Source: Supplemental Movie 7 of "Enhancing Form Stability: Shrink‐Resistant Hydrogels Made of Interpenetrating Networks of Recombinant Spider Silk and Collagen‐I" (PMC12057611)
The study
The authors mix a recombinant spider silk protein carrying an RGD cell-binding tag, eADF4(C16)-RGD, with rat tail collagen-I to make hydrogels, embed fibroblasts, myoblasts or human heart muscle cells in them, and test how the gels and the cells behave.

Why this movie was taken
It is one of a group (Movies 5-8) cited for long-term culture of engineered heart tissue. Cardiomyocytes made from human induced pluripotent stem cells were embedded at 25 million per mL in 25 µL drops of 10 mg/mL silk protein plus 1.6 mg/mL collagen-I, and cultured free-floating. The related figure covers days 28, 56 and 98; which day this movie shows is not stated. Single greyscale panel, apparently transmitted light and a close view; no fluorescent marker is indicated. No drug or electrical stimulation is mentioned for this group. The printed clock runs from 0.00 to 9.58 s over 144 frames, about 0.07 s apart. No scale bar.

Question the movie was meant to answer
After extended culture, is there any spontaneous movement of the tissue, and if so, where, how often and how regular?

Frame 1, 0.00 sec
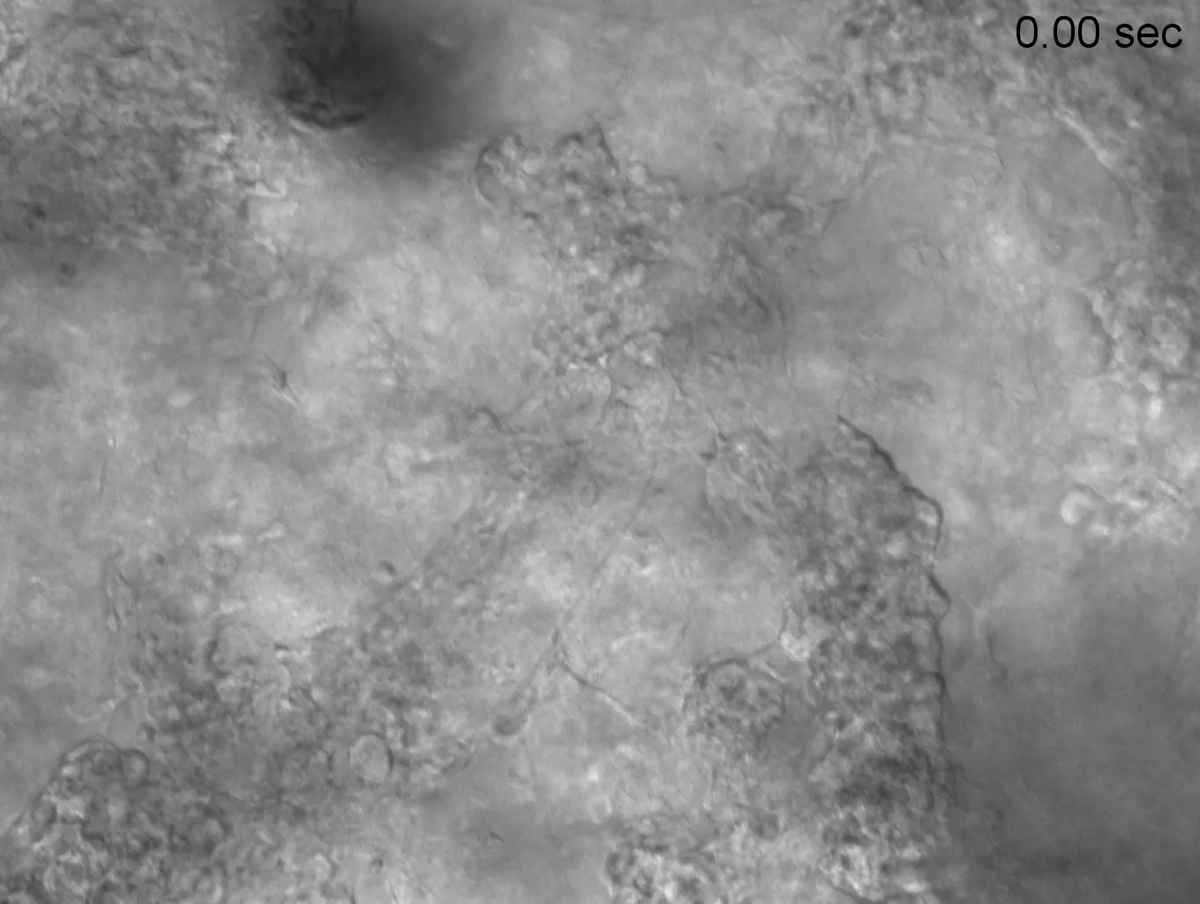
Human iPSC-derived cardiomyocytes, seeded at roughly 600,000 per 25 µL drop, sit here in a gel of spider silk protein and collagen-I, both of which offer sites that integrins can grip. Such cells are typically immature and can pace themselves: membrane currents and calcium cycling bring them to threshold, calcium enters and releases more from the sarcoplasmic reticulum, and sarcomeres shorten until the calcium is pumped away. Gap junctions let neighbours fire together, while the matrix transmits pull or, if stiff or wide enough, keeps groups apart. With no stimulation mentioned, any rhythmic movement would most likely come from the cells' own pacemaking, and its reach would show how far they are coupled.

After weeks of culture the cells are not evenly spread. They appear gathered into dense, granular clusters, one with a sharp, scalloped border, separated by smoother regions that are probably mostly matrix. Thin strands, one joined to a rounded body, cross the clearer area beside that cluster; they could be cell processes or matrix fibres, and unlabelled contrast cannot decide. Nor can it identify every cell as a cardiomyocyte. A single frame cannot tell whether the tissue is resting or mid-contraction, so this is only the reference position.

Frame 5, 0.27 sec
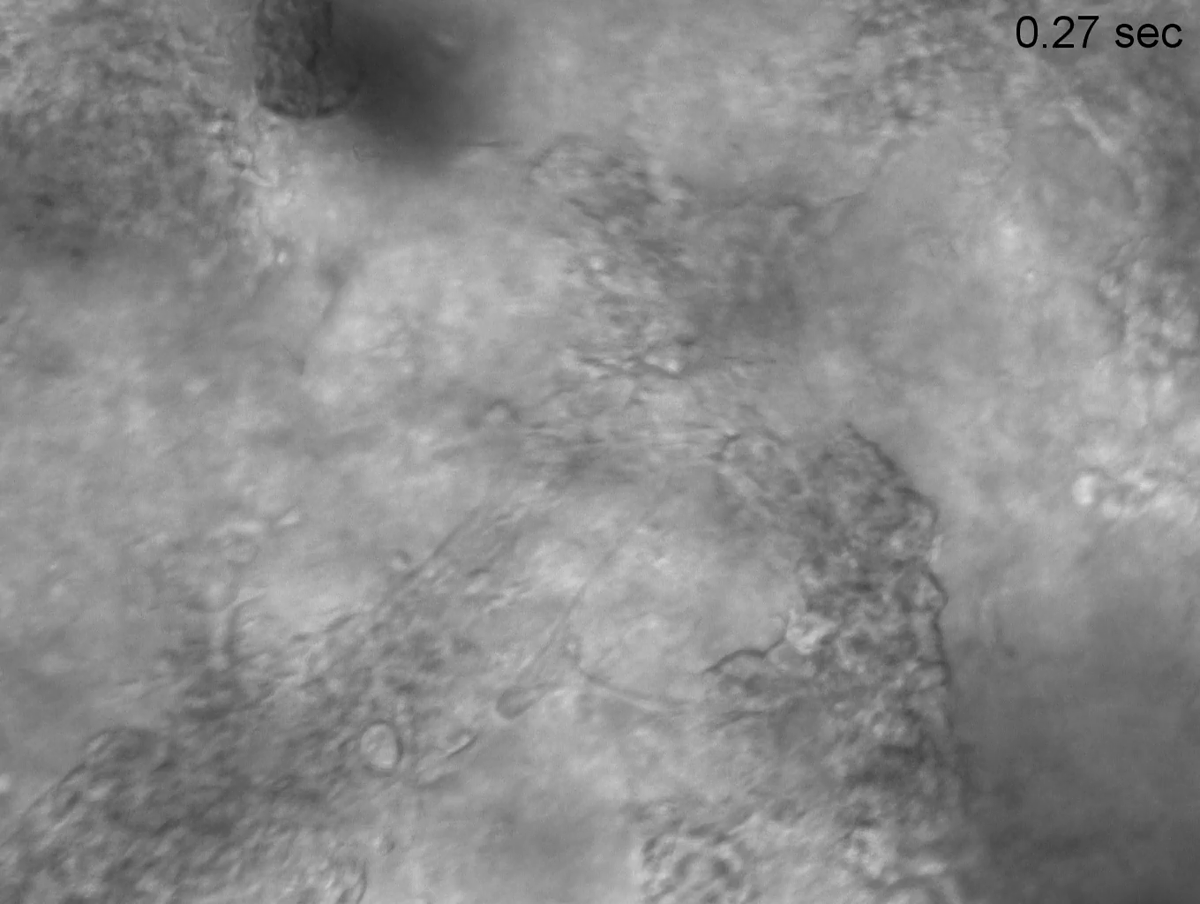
The tissue is moving under its own power: without any stimulation mentioned, cardiomyocytes somewhere in or near this view are probably contracting and dragging cells and matrix with them. The motion starts slowly, gathers speed and has not reversed by 0.27 s, which fits a contraction building up, though without a known resting position a relaxation could look similar.

The tissue deforms rather than drifting as one piece. The upper central cluster slides toward the side of the sharply bordered cluster, while the dark mass above it goes the opposite way. The dense clusters along the lower margin travel about as far as the upper one. The sharp border hardly shifts along its upper part but clearly moves lower down. Between them, one branch of the thin strands swings and appears longer, and the rounded body shifts toward the upper cluster, so these structures are mechanically linked to the moving tissue. Cells also lose sharpness, probably because they move in depth as well.

Such wide involvement could reflect electrically coupled firing or passive pulling through the gel; this interval cannot separate them.

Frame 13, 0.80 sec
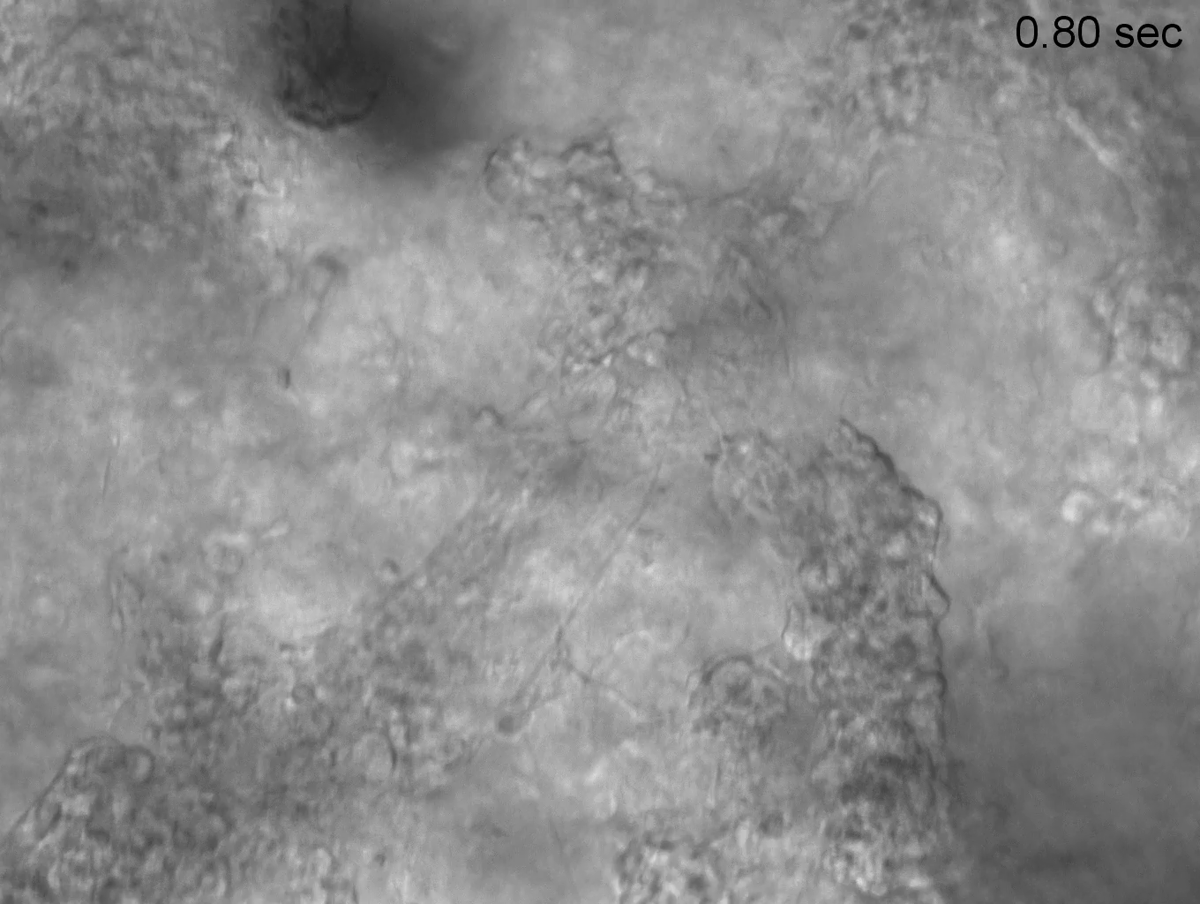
The tissue has reversed direction, so the opening movement was one half of an out-and-back excursion rather than drift. The upper cluster keeps sliding toward the sharply bordered cluster until about 0.47 s, starts back by 0.54 s, returns fastest from about 0.54 to 0.67 s, and has slowed by 0.80 s with most of the way recovered. If the outward half was contraction, cardiomyocytes are now probably relaxing as SERCA and sodium-calcium exchange lower cytosolic calcium and the stretched matrix recoils. The return is brisk, however, so the reverse assignment, with this phase as the active shortening, remains possible.

The clusters and the strands' rounded body turn around within about one frame of each other, which fits shared excitation or a single mechanical pull. The dark mass is the exception: its sideways pull away from the upper cluster ends near 0.27 s, about 0.2 s before the rest turn, and it then comes back. Local pull and the wider tissue's movement therefore add up differently there. The bordered cluster's inner lobe moves only somewhat further than its outer edge, so that edge yields in this phase rather than acting as a fixed anchor. Some cells blur as others sharpen, showing movement in depth too. One excursion says nothing yet about rhythm.

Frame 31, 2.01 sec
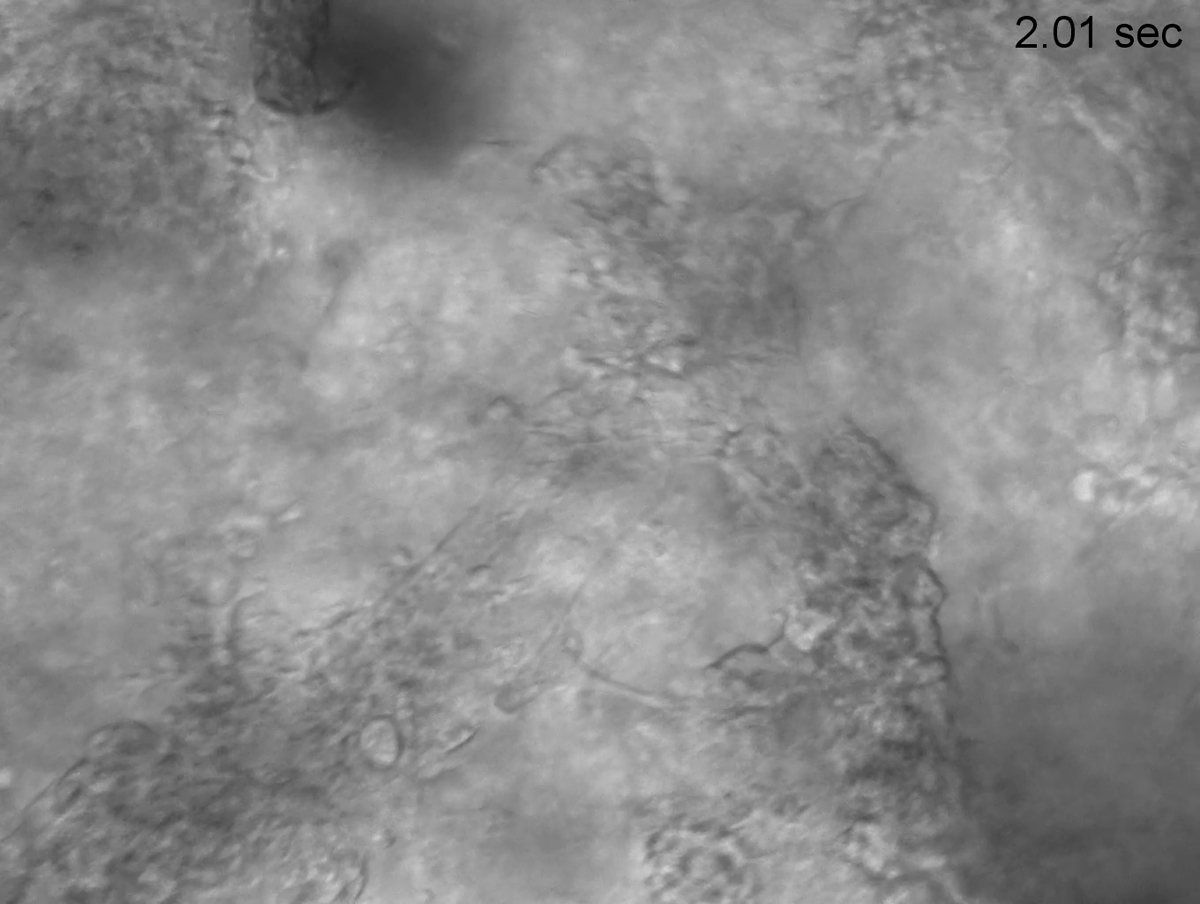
The tissue has paused and then begun a second excursion, which makes repeated spontaneous beating likely. Recoil slightly overshoots by about 0.94 s, then the whole view creeps slowly back together from about 1.0 to 1.6 s with almost no deformation, revealing its resting shape. The earlier alternative, that the return stroke was active shortening, is now unlikely: the outward stroke leaves rest and is probably contraction, with the return as relaxation. During the pause, pacemaking cells are probably depolarising slowly toward threshold.

By 1.81 s the upper cluster, the dark mass and the bordered cluster's upper edge have all begun to move within one frame of each other. The edge first draws inward, toward the upper cluster, so cells in the bordered cluster are probably shortening too. By 2.01 s the upper cluster has slid toward the bordered cluster while the dark mass has moved away from it. The bordered cluster's inner lobe has also moved toward its outer edge, so that cluster is narrower, and the strands swing. The same pattern suggests the same cells pull through the same attachments. Onsets lie roughly 1.7 s apart, about 36 per minute, but one interval cannot establish regularity.

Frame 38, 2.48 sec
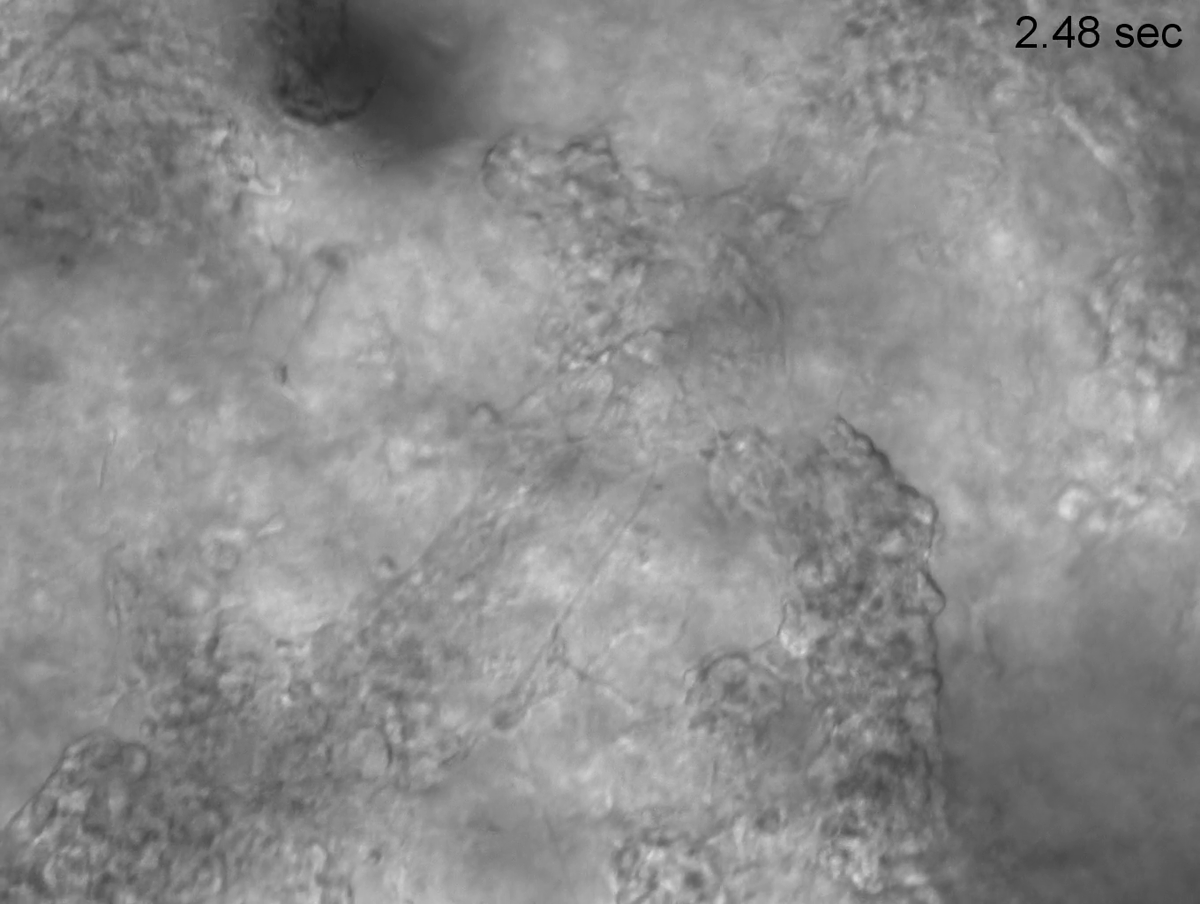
The second beat has peaked and the tissue is now relaxing, so contraction again lasts only a few tenths of a second before the cells lengthen. The cells are sharpest and nearly still around 2.14 s, which probably marks peak shortening. They then recoil, fastest between about 2.28 and 2.41 s, as calcium is presumably cleared, cross-bridges detach and the strained matrix springs back. The first beat peaked near 0.47 s, so the peaks, like the onsets, are about 1.7 s apart. This is still the same single interval, so regularity remains untested.

During recoil the upper cluster and the dark mass approach each other, while the upper cluster draws away from the bordered cluster. The matrix between the first pair was therefore probably stretched during contraction, perhaps by shortening cells on both sides. The long strand branch comes into view as a straight line and the lower cluster's rounded cell blurs, so relaxation also moves tissue in depth. The bordered cluster's outer edge moves about a quarter as far as the upper cluster along its upper part but about half as far lower down, so any anchorage there is probably uneven.

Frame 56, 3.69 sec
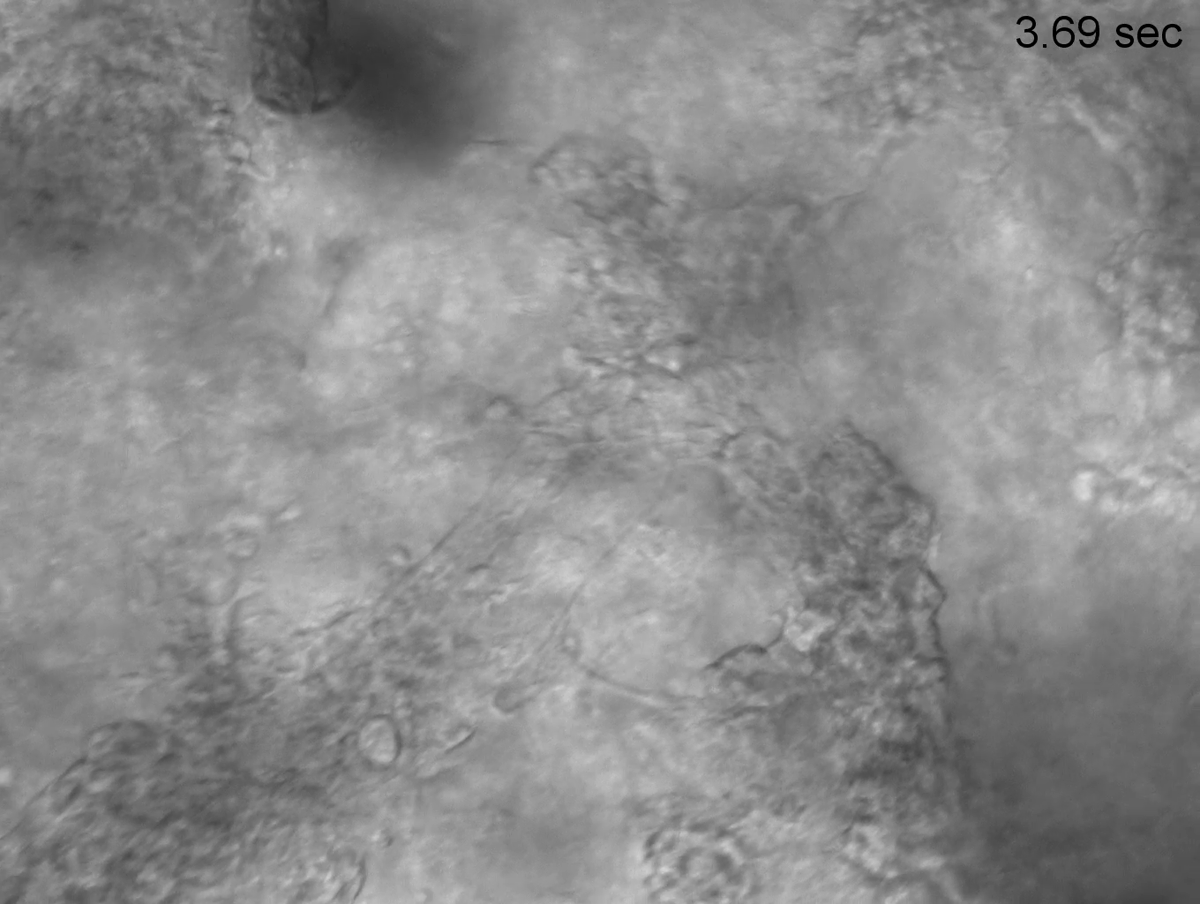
The tissue has rested and fired a third time, so its rhythm can now be tested: this onset follows the last by about 1.7 s, matching the first interval. That fits a common pacemaking rhythm at roughly 36 beats per minute, though two intervals are still few. After recoil slightly overshoots, the cells keep almost the same arrangement from about 2.7 to 3.3 s while the whole view creeps slowly together, so the gel and cell contacts appear to recover elastically. Pacemaking cells are probably drifting toward threshold then.

By 3.48 s the upper cluster, the dark mass and the bordered cluster's upper edge are all moving, having started within one frame of each other. The upper cluster simply moves further, so no region can be named as the leader at this frame rate. The bordered cluster's edge again draws inward first. By 3.69 s the upper cluster has slid toward the bordered cluster while the dark mass has moved away from it, and the bordered cluster's inner lobe has closed on its upper outer edge. The lower part of that edge is carried along. The pull has therefore followed the same mechanical routes in all three beats.

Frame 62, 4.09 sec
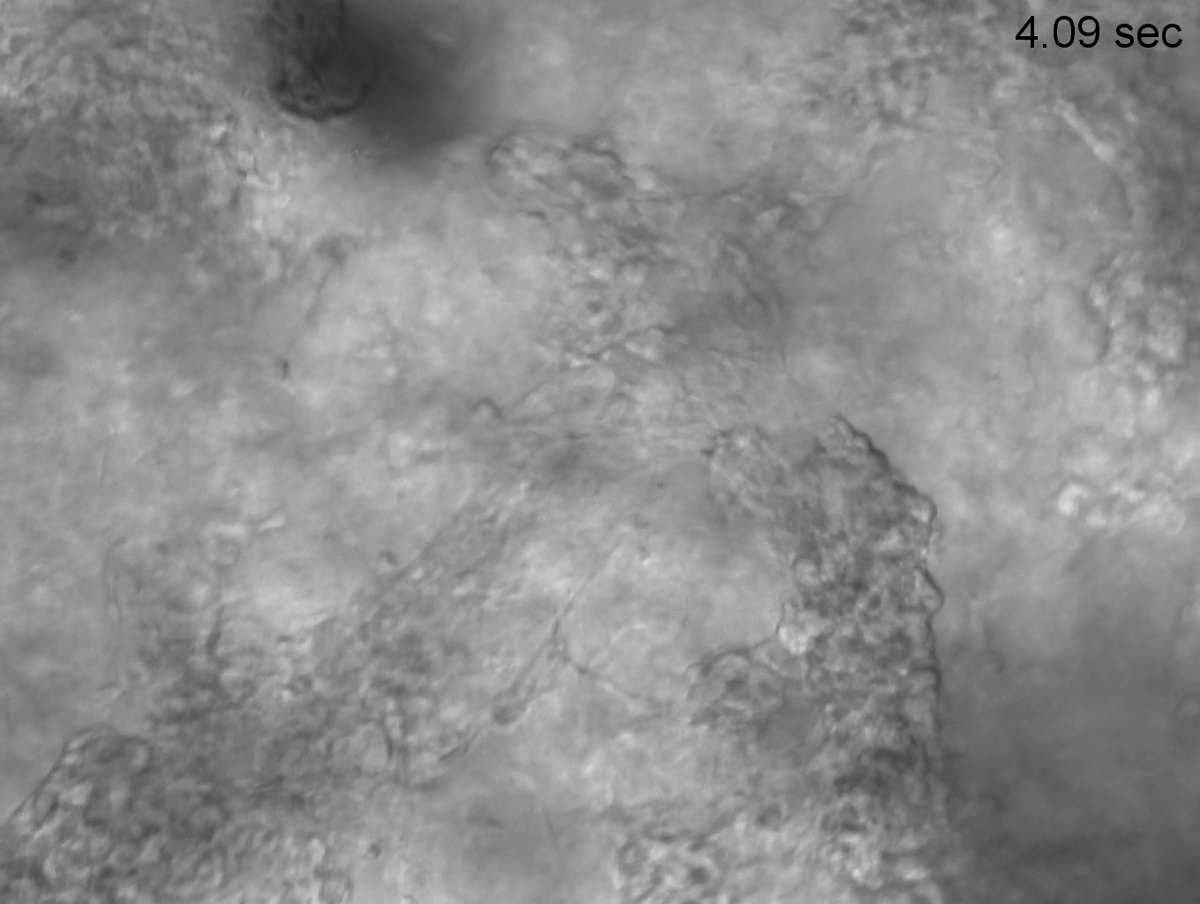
The third beat has peaked and the cells are lengthening again, so the rhythm now rests on peaks as well as onsets. The tissue creeps to its furthest position and nearly holds there around 3.75 to 3.82 s. Peaks near 0.47, 2.14 and 3.82 s are all about 1.7 s apart, strengthening the case for a steady common rhythm at roughly 36 beats per minute, within the 0.07 s sampling.

Relaxation starts gently by 3.89 s and is fastest from about 3.95 to 4.09 s, when the upper and lower clusters streak together. That near-simultaneous release fits coupled cells clearing calcium at similar times, but recoil through the shared gel could also synchronise it. The upper cluster and dark mass approach each other again, and the long strand reappears. The bordered cluster's inner lobe recoils further than its outer edge, so the cluster widens as it relaxes, although the lower edge also moves clearly. The same return path suggests largely elastic deformation, with no obvious slipping of attachments.

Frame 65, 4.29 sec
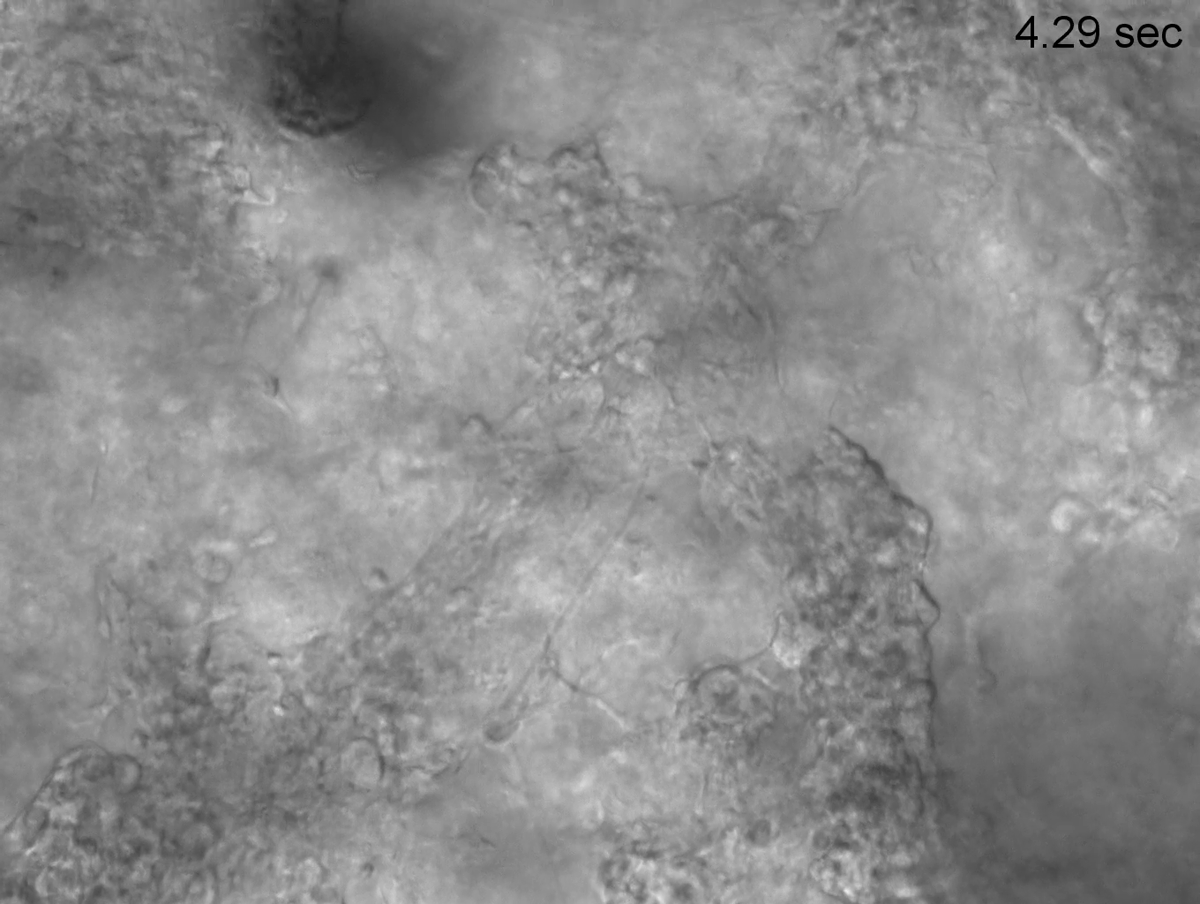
The third beat is finishing: most local lengthening is already done, and the upper cluster's recoil has slowed between 4.09 and 4.29 s, about 0.5 s after peak shortening. This tail probably combines the last cross-bridges detaching as calcium is cleared with viscoelastic recoil of the silk-collagen matrix; motion alone cannot separate them.

The upper cluster draws a little further from the bordered cluster and its individual cells sharpen, as they slow and probably settle back into the focal plane. The long strand reappears almost fully as a straight line, still joined to the branch point and rounded body, so that link survives another cycle.

Most of the movement left is shared. The bordered cluster's outer edge, the strand's rounded body and the dark mass now travel nearly as far as the upper cluster and in much the same direction, and the lower cluster slightly further. Local deformation has largely given way to the return of the whole piece, which suggests the tissue around the view is relaxing too. Full rest is not yet confirmed.

